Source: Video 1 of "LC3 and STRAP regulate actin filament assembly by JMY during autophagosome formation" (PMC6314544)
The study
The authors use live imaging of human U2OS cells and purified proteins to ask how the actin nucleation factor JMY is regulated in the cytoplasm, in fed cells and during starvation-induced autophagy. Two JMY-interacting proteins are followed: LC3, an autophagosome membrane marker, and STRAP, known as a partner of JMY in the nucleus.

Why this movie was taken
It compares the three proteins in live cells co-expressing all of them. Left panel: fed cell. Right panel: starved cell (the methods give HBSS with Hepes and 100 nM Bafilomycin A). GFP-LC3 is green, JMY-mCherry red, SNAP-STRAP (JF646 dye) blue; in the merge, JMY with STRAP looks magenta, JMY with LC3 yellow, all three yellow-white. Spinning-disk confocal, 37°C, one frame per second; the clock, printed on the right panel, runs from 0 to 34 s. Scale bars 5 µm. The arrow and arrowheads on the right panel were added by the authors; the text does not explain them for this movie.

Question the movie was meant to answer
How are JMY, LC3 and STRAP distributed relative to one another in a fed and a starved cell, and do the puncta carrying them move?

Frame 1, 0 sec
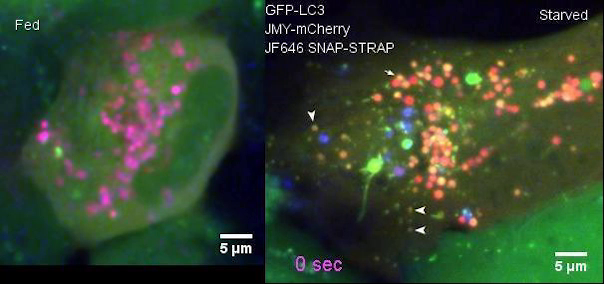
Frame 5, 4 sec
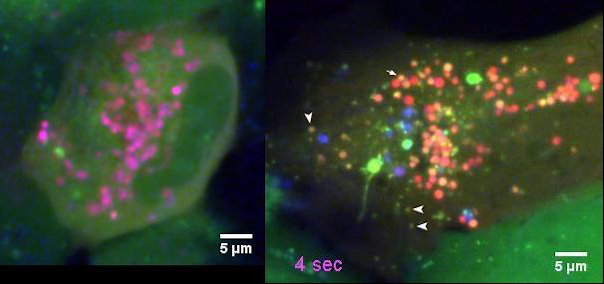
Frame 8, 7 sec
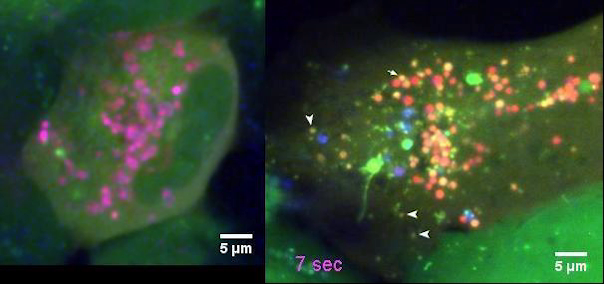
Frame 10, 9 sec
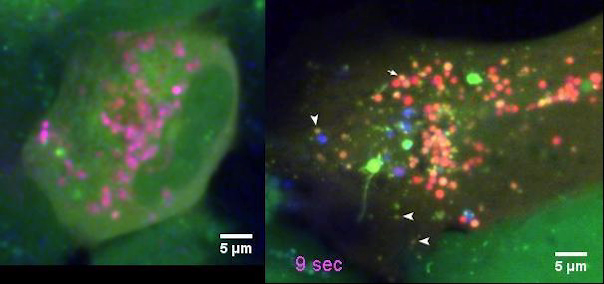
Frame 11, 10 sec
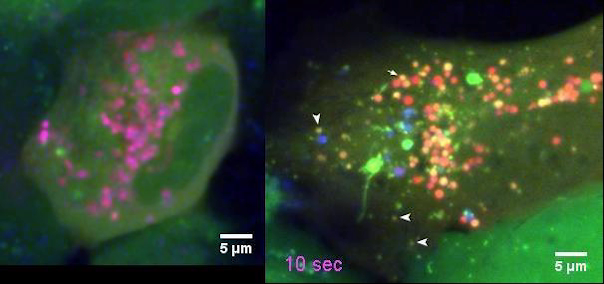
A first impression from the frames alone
A chain of JMY puncta kinks, then lines up as a straight, closely spaced rod that persists. Seen: the row starts roughly straight. By about 4-9 s its outer punctum is out of line. From about 18 s the row is a straight line of near-touching beads that keeps its shape to the end, 16 s later. The notes mention only the kink. Inference: independently anchored vesicles would not be expected to realign and hold a line. The puncta may share an unlabelled filament or bundle, be joined to one another, or be swellings on one tubule. Because they are LC3-poor, this order need not depend on LC3.

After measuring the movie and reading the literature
One vesicle swings out, then rejoins its row
In one row of JMY-carrying vesicles in one starved cell, the row kinks because a single outer vesicle slides about one micrometre sideways and comes back, after which the four main vesicles stay in a nearly straight line for the remaining 16 seconds; the cause was not tested.

This is one event in one row of one starved cell, and the tests that would show its cause (filament or membrane label, depth, drugs on such a row) could not be run.

The row is real. Four JMY puncta (A to D, from the cluster outward) and a faint satellite E were fitted in all 35 frames. The mean deviation of A-D from a line goes from 0.19 µm at frame 1 to 0.44 µm in frames 5-12, then to 0.13 µm in frames 19-25 and 0.09 µm in frames 26-35. Simulated refits give an error near 0.02 µm; drift is at most about 0.06 µm. The first reader's refutation test, deviation not falling after 18 s, therefore fails, and kink, line and persistence stand for the four main beads.

What happens is simpler than a chain reordering itself. A and B hardly move and C shifts modestly. D alone slides up to 1.3 µm away and returns, along a nearly straight path roughly at right angles to the row. Meanwhile the C-D spacing grows from 1.4 to 2.2 µm and the light between them falls to 27% of the peaks. So this is not a rigid rod and probably not one tubule; the paper's JMY panel also shows separate spots. The satellite is in line only around frames 19-25 and then appears on D's other side as a hook.

I read it as a mostly stationary row with one member making an out-and-back excursion. With A-C largely held, the line depends mainly on where D stops, by rough estimate a one in five to ten outcome, which weakens the inference that independent vesicles would not realign. Several measurements point the other way: C moves about 0.3 µm as D docks, the A-D distance stays at 3.55-3.9 µm during the swing, D-E spacing is nearly fixed, and the bend keeps falling to zero. A shared support (20%) or linkage (10%) is therefore not excluded. D's typical speed matches LC3-negative puncta in the paper, but C's is the same, so that match is weak.

'LC3-poor' is right for B and C, not A. Fig. 1A shows STRAP along the row.

The passages and legends read do not describe the row; Fig. 1A shows it kinked in the JMY panel and straight in STRAP and merge, probably different time points. The image of Fig. S1 was not opened. Static straight rows exceed a jitter null in this cell and in Video 5, but that count cannot separate order from close packing, and kinking was not tested in any other movie. Searches returned no such string. Interest is low unless linkage can be shown.

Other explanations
(a) Shared unlabelled filament, bundle, ER tubule or nuclear-surface groove that sets the line (about 20%). For: RMS falls to 0.05-0.14 µm from f20; C-D bearing returns (54° at f1, 53° at f20); the paper proposes JMY movement along ER tubules (text and S3 legend); Fig. 1A's STRAP streak is straight while its JMY panel is kinked, which would fit a straight STRAP-positive track if the panels are simultaneous. Against: D leaves at about right angles; the satellite ends off-axis; in the movie the blue signal on the line drops when D leaves. Untested: no label.
(b) Physically joined beads (about 10%). For: fixed A-B, B-C and D-E spacing; near-constant A-D distance; D and E co-move in x (steps r 0.75); C shifts as D docks. Against: C-D spacing changes by half; C-D steps hardly correlate (r 0.25, 0.16); D-E y steps are anti-correlated (r -0.31); fixed spacing also follows from stationary beads.
(c) Swellings on one JMY-positive tubule (about 3%). For: the paper mentions JMY/LC3 tubules, visible in Video 2. Against: the signal nearly separates at f10; beads are separate in Fig. 1A JMY.
(d) Focus, projection or encoding artefact (about 2% for the motion). D moves over many frames, well above drift and fit error. Straightness in depth cannot be tested in a single plane.

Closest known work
Nearest: PMC6314544 (source; opened, passages): same cell, nonmotile JMY/STRAP puncta, saltatory triple-positive puncta, occasional JMY/LC3 tubules, JMY moving along VAP-A-labelled ER tubules. Left as new: only that in 1 row a single punctum leaves, returns and the four line up, which the passages read do not describe.
PMC6697732 (WHAMM and autolysosome tubulation; opened, matched passages only): a JMY relative drives tubulation of autolysosomes through actin; no kinking row in those passages.
PMC4532831 (JMY at autophagosomes; opened, matched passages only): LC3 targeting and actin nucleation; no row or chain motion in those passages.
Seen only as search openings, not opened: PMC12143387 (HOPS-dependent autophagosome-lysosome clusters, not a straight row), PMC9745847 (review of stop-and-go endosome motion, the general kind seen here), PMC6125338 (small-scale vesicle fluctuations).

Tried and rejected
Drift and spliced frames: excluded as the cause. Green flicker changes hue, not red positions. Fit artefact: simulated refits recover RMS to about 0.02 µm and bend to 2-4°. The first fit swapped D and E late; corrected in a check. Beaded tubule: disfavoured by the C-D gap. Rigid rod: rejected by C-D separation. Straight-row counting: its positive control was weak, as it found the target row only at frame 35 of four frames tested and missed frame 22 (A-B-C bend 27°, limit 20°); its jitter null also breaks close packing. The excesses over null in starved V1 and V5 run toward ordering but cannot be separated from packing. Blue-residual maps were dominated by compression blocks and not used. Video 7 (LC3 only) was not opened.

